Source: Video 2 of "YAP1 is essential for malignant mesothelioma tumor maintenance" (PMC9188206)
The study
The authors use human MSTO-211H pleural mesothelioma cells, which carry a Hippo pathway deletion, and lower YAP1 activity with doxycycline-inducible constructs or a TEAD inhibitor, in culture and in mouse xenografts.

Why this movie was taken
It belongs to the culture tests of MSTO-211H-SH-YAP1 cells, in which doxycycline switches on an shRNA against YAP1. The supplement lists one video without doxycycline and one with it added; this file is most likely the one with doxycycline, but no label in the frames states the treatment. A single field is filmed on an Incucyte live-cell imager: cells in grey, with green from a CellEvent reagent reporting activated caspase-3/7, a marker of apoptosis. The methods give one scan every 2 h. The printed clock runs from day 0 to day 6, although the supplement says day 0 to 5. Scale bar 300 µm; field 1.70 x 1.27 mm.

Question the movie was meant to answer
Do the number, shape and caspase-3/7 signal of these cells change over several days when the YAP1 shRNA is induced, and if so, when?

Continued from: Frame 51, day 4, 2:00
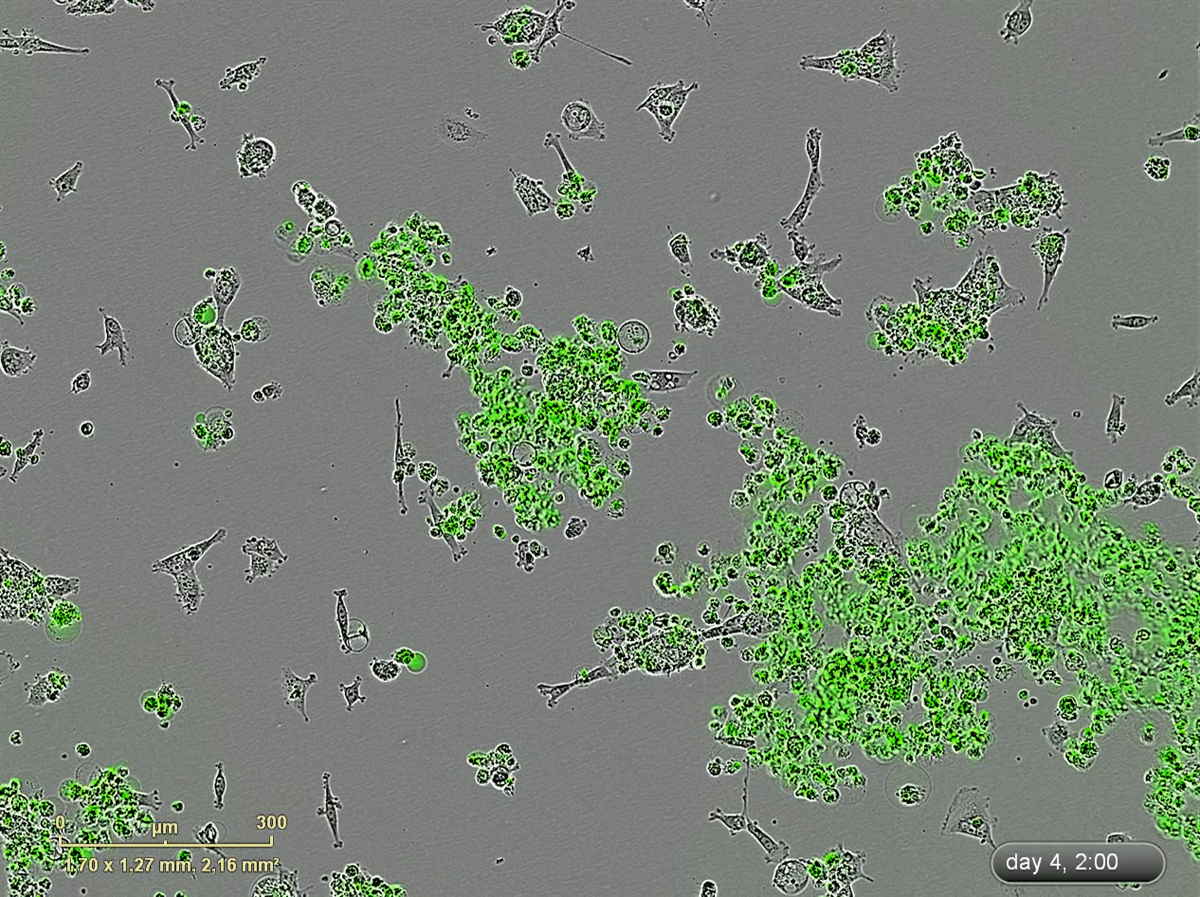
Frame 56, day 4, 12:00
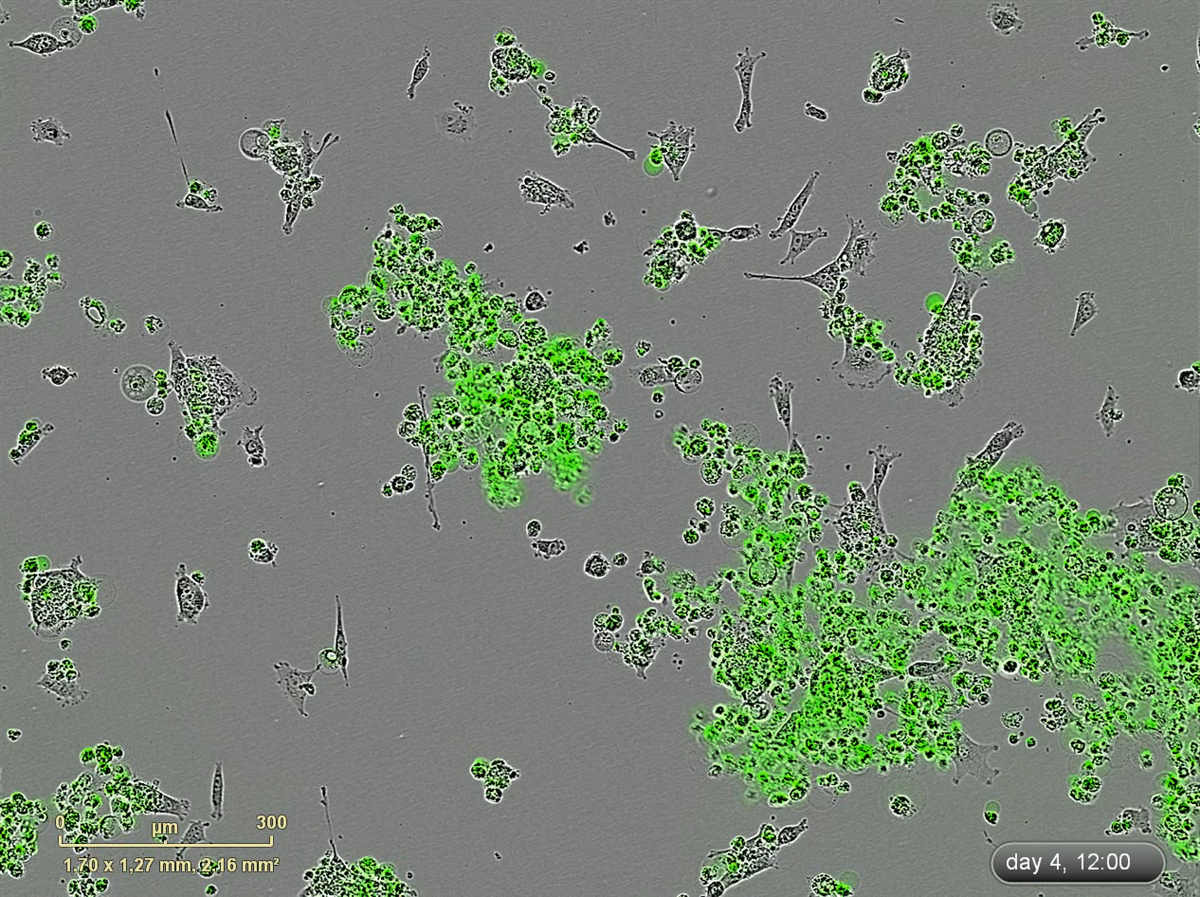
Contraction and weakening anchorage are now dismantling one large attached group while another recovers. The sheet below the central rafts loses its long left arm by 4:00, leaving a separate cell at its former tip, draws into a knobbly mass against the dead cells by 6:00, and by 8:00 leaves rounded clumps and a clear balloon. The arm had probably been a joined neighbour that let go. Actomyosin pulling probably outlasted adhesion, with YAP1 loss or dying members weakening it.

On the left, a group compacts by 6:00–8:00 with a caspase-positive sphere attached, then respreads into a flat sheet by 12:00, so some survivors still rebuild adhesions at 108 h. The right-hand sheet and central strand meet by 10:00.

A smooth, evenly positive sphere beside the central heap appears by 4:00, dims by 10:00 and is gone by 12:00, suggesting late leakage or drift. The heap's lower end blurs, probably corpses lifting off. No surge or division is resolved.

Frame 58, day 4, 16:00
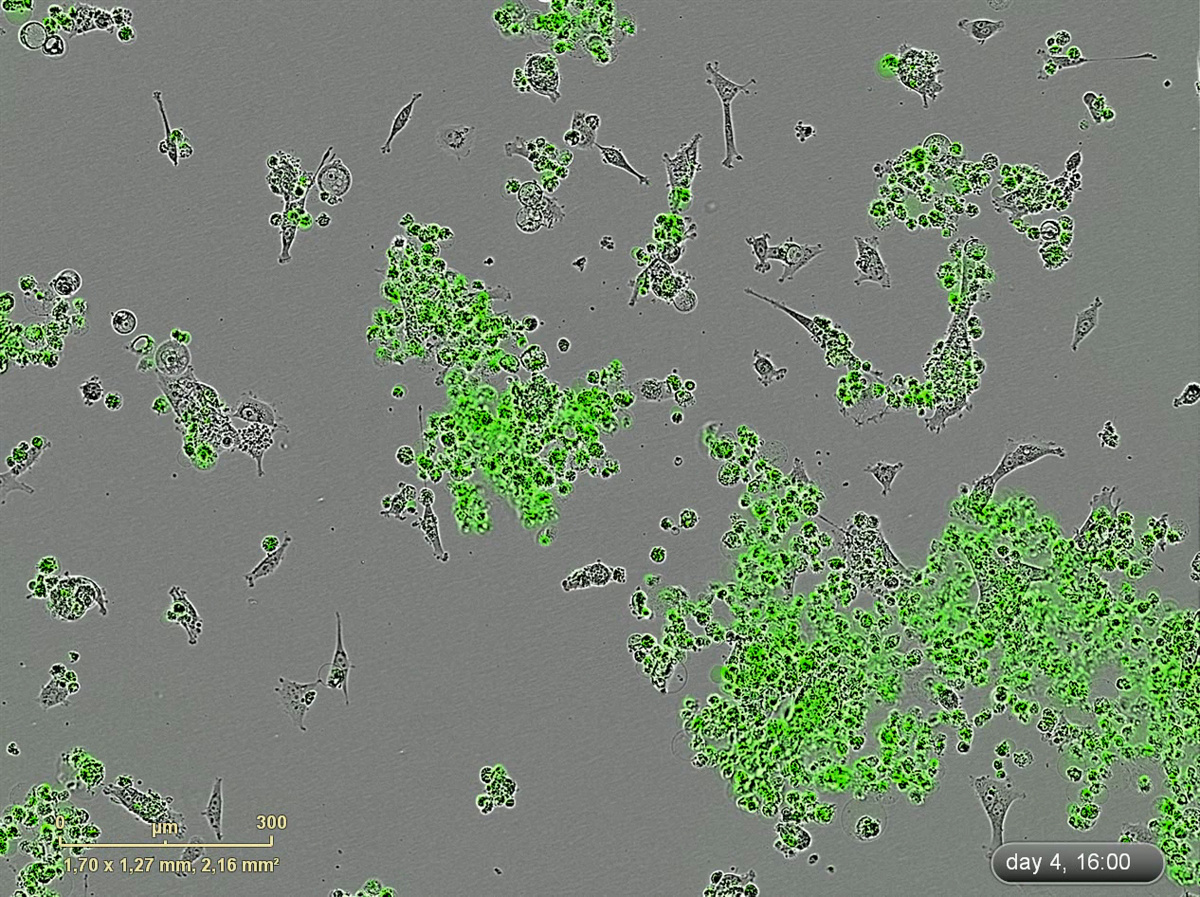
Attached survivors still generate polarised movement at 112 h, so any YAP1 loss has not shut down their migration machinery. At the lower edge of the main dead mass, a stellate cell largely free of caspase-3/7 signal elongates by 14:00 and pulls away from the corpses by 16:00. On the upper left, a cell with a long fine process shifts its body toward the tip between 14:00 and 16:00, carrying caspase-positive bodies along. Its process therefore probably held an anchored end that actomyosin pulled against.

Groups still go both ways. The right-hand sheet and a neighbouring strand form a continuous arc by 14:00 that persists, while a flat group at lower left rounds up by 14:00. The mid-left sheet extends a broad, nucleated cell.

The evenly positive sphere beside the right-hand sheet is gone by 14:00, and another appears on an upper-right cluster, probably a recent death or drift. Dead clumps enter at the top edge and leave at the bottom, so total signal still mixes drift with death. No surge or division is resolved.

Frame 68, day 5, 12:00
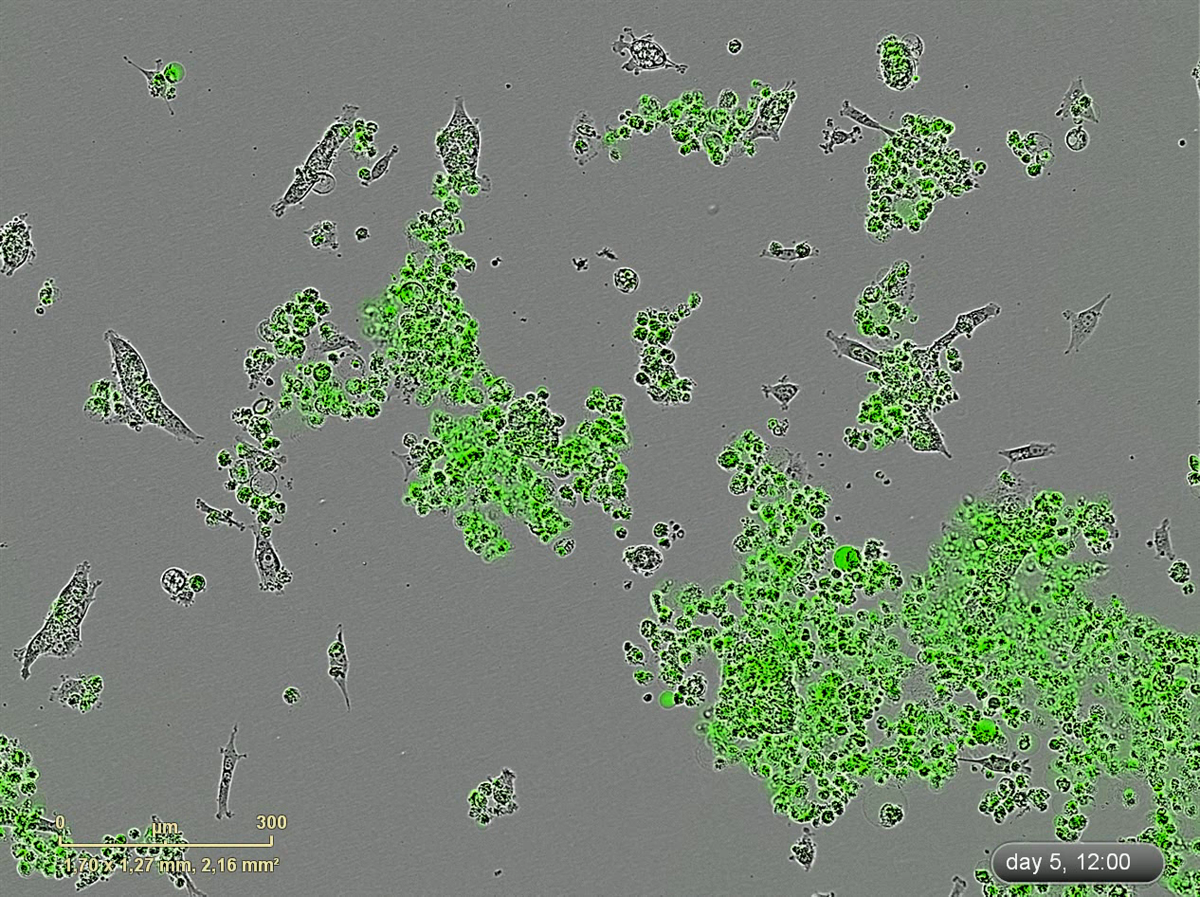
Solitary survivors hold on without clearly multiplying, while groups still alternate between contraction and spreading. A spindle left of centre, with caspase-positive bodies lodged on it, and a caspase-free one at the far right hold almost the same places for all 20 h, without visible division. That hints at slow or arrested cycling, which reduced YAP1-TEAD output could cause, though two cells cannot establish it. A third spindle, at lower left, does not stay put: it rounds to an oval by 0:00, shifts roughly 50 µm, is a small two-lobed body at 6:00, and from 8:00 spreads into a single long cell. It may have attempted division, or lost and regained its grip.

The right-hand arc I called persistent had contracted into a compact mass by 22:00, then put out arms from 2:00 and was star-shaped by 12:00. A lower-left group elongates by 2:00 and keeps that form. Adhesion and actin protrusion therefore still work at 132 h.

A caspase-positive raft travels steadily from the left edge to the central heap, joining it by 12:00. Spread cells within it may be towing the corpses, though drift could suffice. Several evenly positive spheres stand out at 12:00, most on the main dead mass, probably recent apoptosis, but no general surge is established.

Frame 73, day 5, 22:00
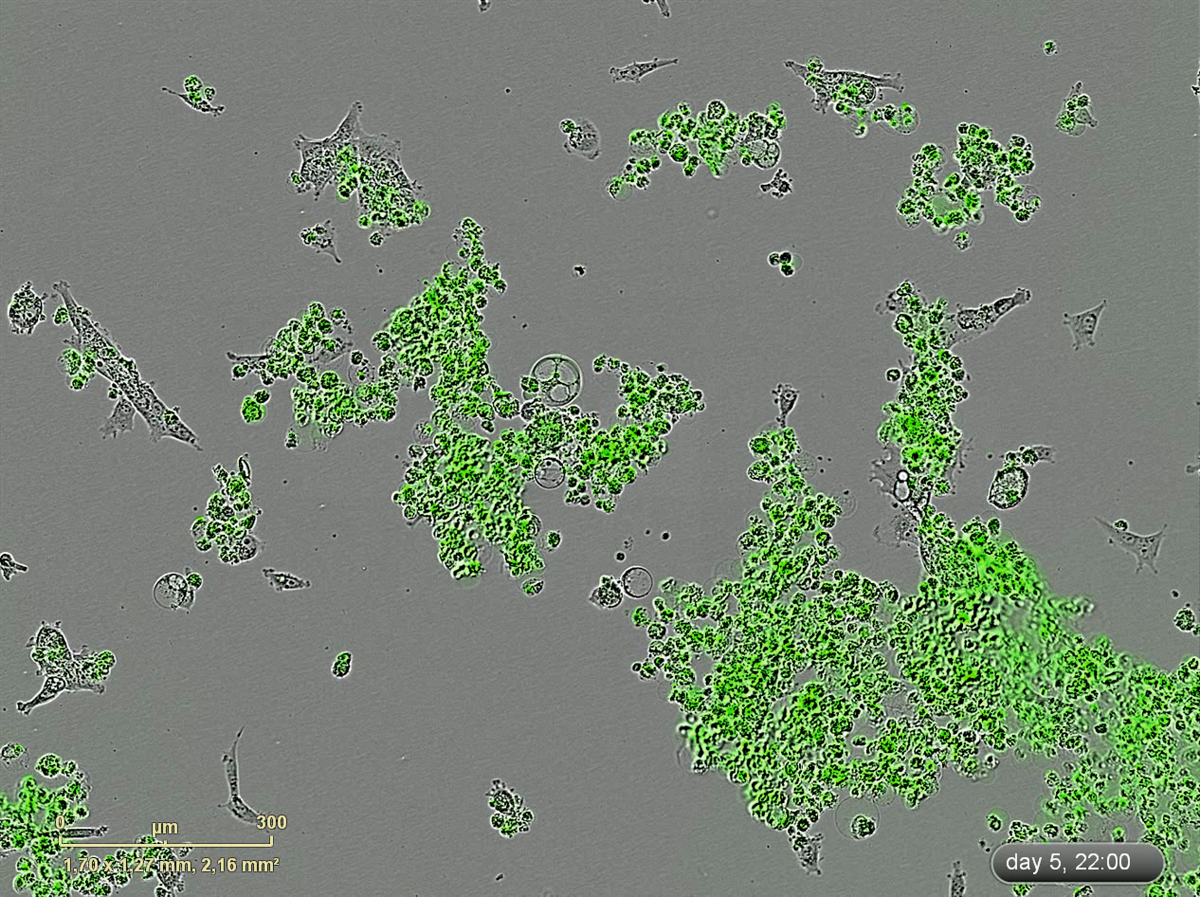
A solitary survivor probably dies in place while other cells keep crawling and spreading at 142 h. The spindle left of centre has been replaced by 14:00 with a small, rounded caspase-positive cluster that stays put, as expected if adhesion failed and apoptosis followed; the cell could instead have crawled off and left corpses. The far-right spindle keeps its place and broadens into a flat polygon, and the lower-left cell stays elongated where it respread, both without visible division.

At the main dead mass's upper edge, a flat cell extends a broad lamella by 16:00, and by 22:00 spread cells bridge to the right-hand group. Bright vacuoles in one may reflect stress or fluid uptake. That group's star shape was brief: it has become a corpse-laden column. Upper-left groups merge into a broad sheet, and the left strand lengthens from about 200 to 300 µm, so actin protrusion and adhesion persist.

The evenly positive spheres on the main mass are gone by 14:00, through leakage or drift; no general surge is evident.

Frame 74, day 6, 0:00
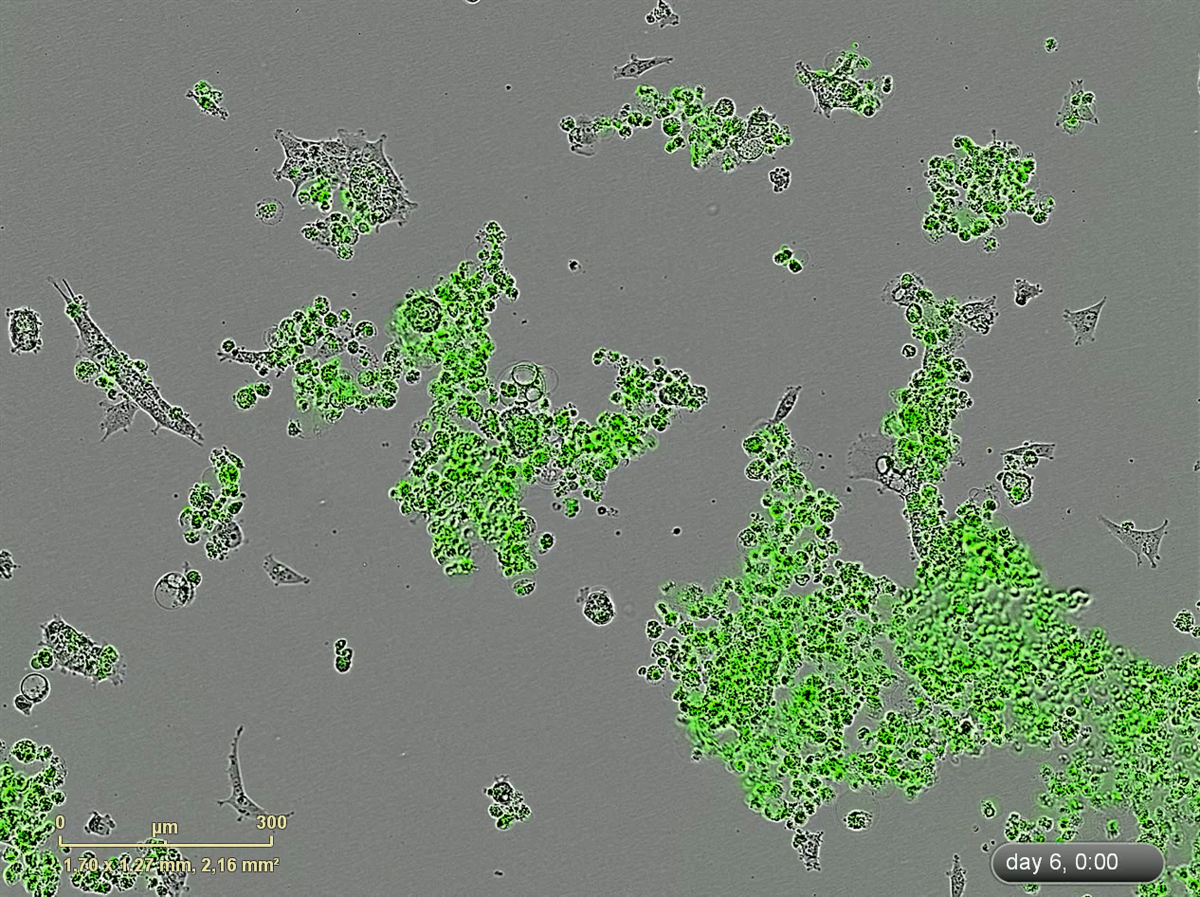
The attached survivors still protrude and contract at 144 h, so any YAP1 loss has left a working actin and adhesion system in at least some cells, without population growth. The vacuolated cell above the main dead mass replaces its ragged margins with a broad, smooth-edged lamella about 50 µm wide. A vacuole remains, so whatever stress or fluid uptake produced it has not stopped actin-driven spreading.

Other cells pull in. The spread arm at the top of the right-hand column shortens into a rounded cell, leaving a small separate cell or fragment near its former tip. The lower-left branched group compacts into a block, and a clear balloon now lies beside it, perhaps from a member in late death. The upper-left sheet keeps taut, inward-curved edges, as expected of tension held at adhesive corners.

The lower-left and far-right spindles remain in place, undivided. The dead masses reshape without a clear caspase-3/7 surge. Cells clear of signal now cover about 8% of the field and caspase-positive material about 13%; in the untreated companion movie the figures are about 83% and 4%. Failed expansion and excess death therefore go with the probable knockdown, not with this culture in general.

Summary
MSTO-211H cells survive by gripping the substrate through adhesions and actomyosin, which YAP1-TEAD output normally supports; in other cells YAP1 drives genes for integrins and focal-adhesion proteins (PMC5440673). They begin round at 0 h, and by 8–20 h some spread into spindles while others stay round. Caspase-positive bodies accumulate fastest from 10 to 34 h, through apoptosis, poor attachment and drifting corpses. The attached cells then expand for a time: cells clear of signal grow from about 14% of the field at 20 h to 27% at 54–64 h, by spreading and probably some division, in networks where contraction competes with protrusion and young contacts. After that they decline, to 20% at 76 h, 12% at 98 h and 8% at 144 h, probably because death, detachment and emigration exceed division, though corpses may hide some. The dead gather into dense heaps while nearby substrate empties. Some survivors still crawl and spread at 144 h.

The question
Yes: number, shape and caspase-3/7 signal all change, and the untreated companion movie shows when. Both cultures start alike and spread alike. Untreated cells clear of signal match these at 30 h (about 20% of the field), pull ahead by 36–48 h (37 versus 25% at 48 h), cover about 67% at 70 h and are nearly confluent by day 4. Here growth lags from about a day and a half, stalls at 54–64 h and turns to loss. Networks give way to corpse-laden groups and isolated cells. Caspase-positive area rises gradually, without one late surge, from about 4% at 20 h to 8% at 44 h, 11% at 92 h and a plateau near 13% from about 118 h; untreated it stays near 3% until late and ends at 4%. The lag and later loss fit gradual YAP1 depletion. The early excess of dead cells may partly be drift and replating. Limits: one field per condition, treatment inferred from the file order, no YAP1 measurement. Brief rounding of cells resembles mitosis in both movies, but two-hour scans do not resolve daughters, so the balance of division and death is inferred.

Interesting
First, dying cells swell into balloons: some evenly filled with reporter that dims over hours, others nearly clear and intact for at least four hours. Spheres and balloons also occur in the untreated culture, so they are probably how these cells die, not a mark of YAP1 loss. Caspase-3 cleaving gasdermin E can cause such ballooning (PMC5216131), but secondary necrosis can also proceed without it (PMC12697764). The swelling is clear, the mechanism speculative. Membrane-impermeant dye, LDH release, gasdermin E blots and knockout would test it.

Second, contraction is sometimes reversible: a compact ball at day 3, 4:00 respread by 10:00. Retained adhesions may allow recovery while YAP1 is low, or some cells may have escaped knockdown. I am fairly sure of the respreading, unsure why. Live actin and paxillin reporters, ROCK inhibition and single-cell YAP1 staining would help.

Third, isolated survivors have different fates. One far-right spindle stays put from day 4, 16:00 to day 6, broadening without visible division; one left of centre holds for 20 h or more, then gives way to a caspase-positive cluster; one at lower left rounds up, becomes two-lobed at day 5, 6:00, and respreads as one cell. Arrest, delayed death and failed division are possible; confidence is low with three cells. FUCCI reporters, EdU, p21 staining and doxycycline washout would distinguish these.

